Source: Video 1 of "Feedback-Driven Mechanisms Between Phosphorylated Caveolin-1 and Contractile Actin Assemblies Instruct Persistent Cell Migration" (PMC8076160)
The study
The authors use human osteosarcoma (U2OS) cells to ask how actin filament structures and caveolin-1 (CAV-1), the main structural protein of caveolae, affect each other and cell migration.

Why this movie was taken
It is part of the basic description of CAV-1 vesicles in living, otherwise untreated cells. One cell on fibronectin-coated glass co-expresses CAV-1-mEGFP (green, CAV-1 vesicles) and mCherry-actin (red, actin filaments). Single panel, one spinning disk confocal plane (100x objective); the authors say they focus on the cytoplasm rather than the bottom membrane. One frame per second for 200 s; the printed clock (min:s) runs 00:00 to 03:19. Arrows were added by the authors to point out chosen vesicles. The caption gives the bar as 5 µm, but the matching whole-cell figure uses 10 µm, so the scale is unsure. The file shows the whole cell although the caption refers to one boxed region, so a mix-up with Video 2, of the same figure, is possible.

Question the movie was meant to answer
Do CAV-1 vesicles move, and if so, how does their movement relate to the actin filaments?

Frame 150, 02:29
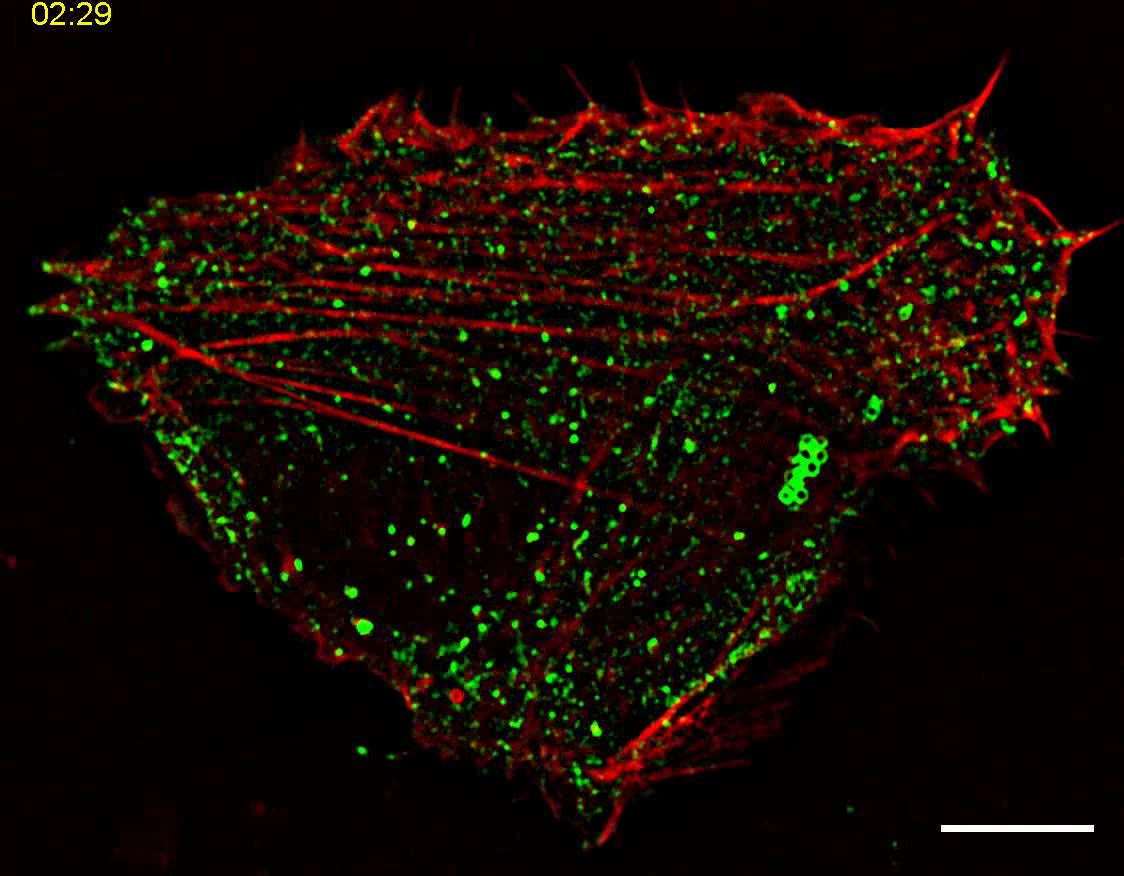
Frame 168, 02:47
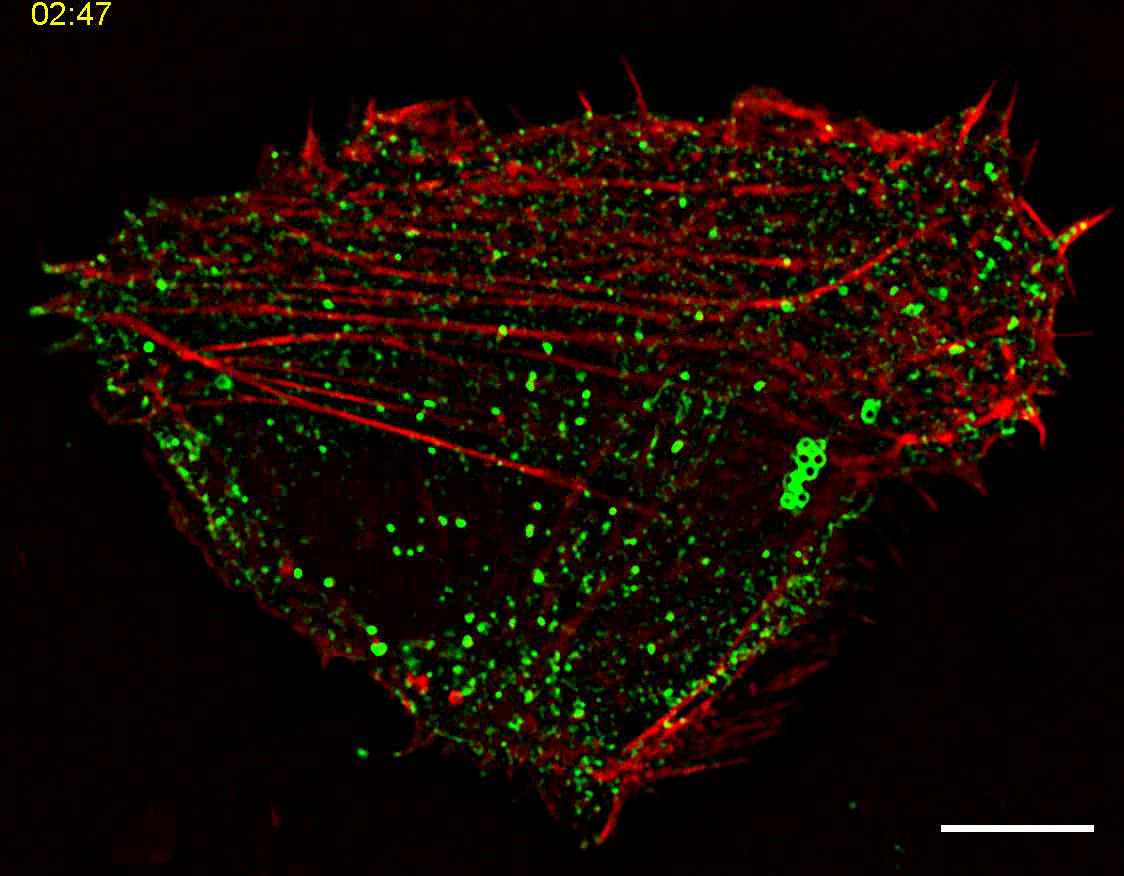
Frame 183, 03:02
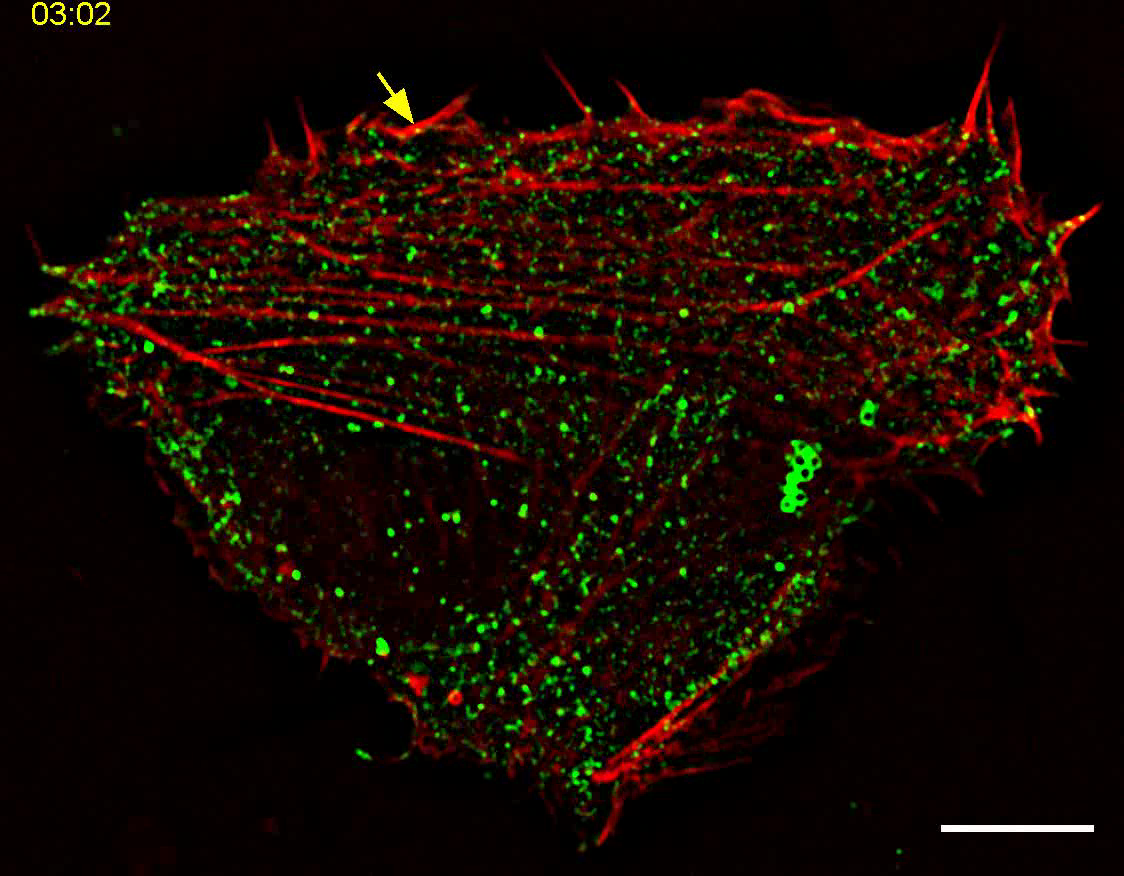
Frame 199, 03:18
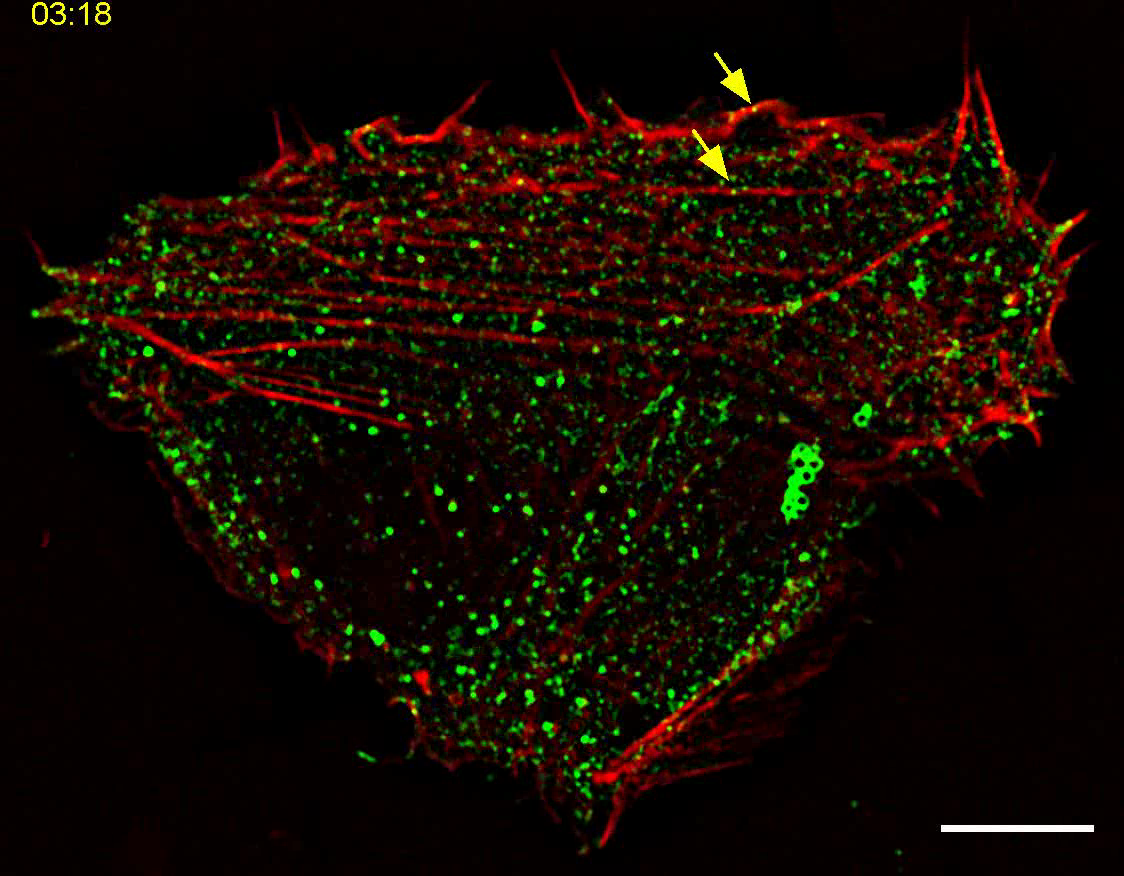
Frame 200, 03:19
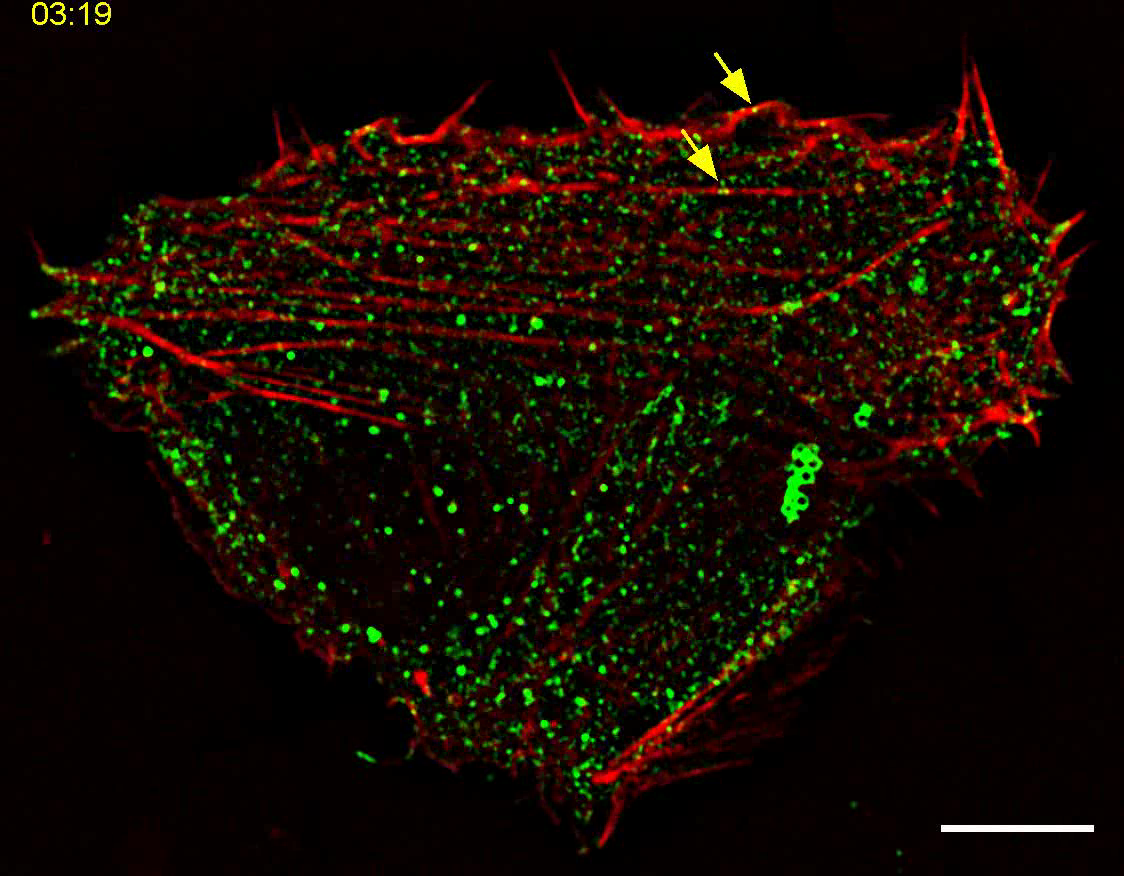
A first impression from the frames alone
One stress fibre releases at its inner end and shortens more than 10 µm without slowing. Seen: the fibre's link to a bright node thins and is lost by about 02:55. The free end then retreats toward the narrow end at roughly 0.4-0.5 µm/s to the last frame. Markings along the fibre move the same way, faster near the free end, and neighbouring fibres do not follow. Known: severed stress fibres usually recoil fast and then plateau (PMC4559901), and unrepaired strain sites end in retraction (PMC3749209). Inference: the lack of a plateau suggests continued myosin shortening along the whole length, or serial loss of side attachments, rather than elastic recoil alone. A spontaneous release in an unperturbed cell is outside the study's question and gives a natural version of the laser-cut experiment.

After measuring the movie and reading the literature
One actin cable lets go and keeps shortening
In one undisturbed cell, one long actin cable lost its inner attachment and its free end then drew back about 10 micrometres in 24 seconds, still moving when the movie ended, though parts inside the cable did slow.

No test of cause is possible here: the movie has no myosin marker, inhibitor, z-stack or matched laser cut, and the event was counted once, in one fibre of one cell. What follows is a description plus an inference.

Stress fibres are contractile actin cables held under tension between attachments. In this untreated U2OS cell the lowest long fibre runs from the narrow end to a node where it crosses a faint bundle. It holds its position until about 2:30. From about 2:42 its dense part slides from the node while a thin strand bridges the gap; the strand is lost by about 2:56. The free end then travels to the last frame, ending about 11.6 µm from the node if the bar is 10 µm, as pixel size and figure suggest, or half that if it is 5 µm.

A kymograph along the moving centre line is the key test. Markings inside the fibre move too, faster farther from the narrow end, while the same measure gives no motion before release or at the node. Focus loss alone, end-only disassembly and drift therefore do not explain it. After tether loss the visible tip does not slow: an exponential fits no better than a line and speed rises from about 0.34 to 0.51 µm/s.

Several results limit the first reading. The dense front was probably fastest before the tether broke, and one inner track slowed from 0.39 to about 0.22 µm/s, so 'without slowing' fits the tip after frame 176 only. The nearest neighbour does move, by 1.0-1.4 µm from the same moment, then mostly slows. Outer markings move before the tether breaks, so a local change of pull may have caused the detachment. Signal density does not rise, so compaction is not seen, and total signal falls. Strain rates depend on method, from about 1 to 3.6% per second.

Active shortening of a detached fibre against drag remains my best account, at about 50%. Recoil limited by drag and serial loss of side attachments is close behind, and only 24 s of record follow tether loss.

Figure 1C shows this cell for vesicle motion with boxes elsewhere, and the passages searched do not mention the event. Spontaneous stress-fibre failure with permanent retraction is already published, and cut fibres retract. What remains new is one natural example at a fibre junction with a measured speed profile. The other movies opened cannot test it.

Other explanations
1. Elastic recoil limited by drag or serial loss of side attachments (about 35%). For: early fast front, slowing inner track, far segment moving almost rigidly in 172-178, tip speeding up as less fibre remains to drag, fibre swinging upward. Against: a simple exponential of the tip finds no decay. Untested.
2. Change of pull near the narrow end, with detachment as a consequence (about 30%, can coexist with the others). For: neighbour shifts at the same moment and outer markings move before tether loss. Against: thick upper fibre and left node stay put.
3. Tilt or focus change (under 5%). For: falling total signal. Against: markings travel; node and crossing bundles stay in view. No z-stack, so a partial tilt is not excluded.
4. Disassembly from the end only (under 5%). Against: internal markings move. Disassembly alongside shortening is possible; flow into a side root takes a part I could only estimate roughly.
5. Drift or repeated frames: no zero-difference frame pairs, node static in the kymograph. The separate debris drift check failed.

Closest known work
Nearest: PMC3749209 (passages opened). Spontaneous strain sites that fail to repair give 'rapid and permanent retraction of the two ends'. Same: spontaneous thinning, failure, lasting retraction. Left as new: failure at a junction with a crossing bundle, one visible retracting end, and a measured speed profile, in one fibre.
PMC4559901 (passages opened): laser-cut fibres followed for 80 s and fitted with a decaying curve and plateau; discusses pinning and motor friction. Different: cut by laser, longer record.
PMC4714978 (passages opened): in U2OS cells, fibres not under tension are decorated by disassembly factors and disappear.
PMC11118565 (passages opened): strain-site repair and rupture, reconstituted.
PMC3711034 (opening only): fibres damaged by AFM.
From memory, not tested: Kumar 2006 and Smith 2010 (both unavailable), Russell 2009, Stachowiak 2009, Katoh 1998.

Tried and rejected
The first fixed-line kymograph missed the swinging fibre and mixed in the neighbour, so the centre line was traced per frame. Automatic extremum tracks jumped to static spots and were dropped. Template tracks of a check partly converge, so their segment masses were not used. The linear velocity fit had correlations of 0.44-0.54 in most windows from 164 to 178 and was not used there. Isolated cross-correlation values (-12.0 at 185 px in frames 184-190) are treated as mismatches. Debris drift check failed because the speck left the threshold window. The bright green cluster moves about 7 px over frames 151-200 while the node does not, so it is not a drift standard. A guessed paper id was unrelated.

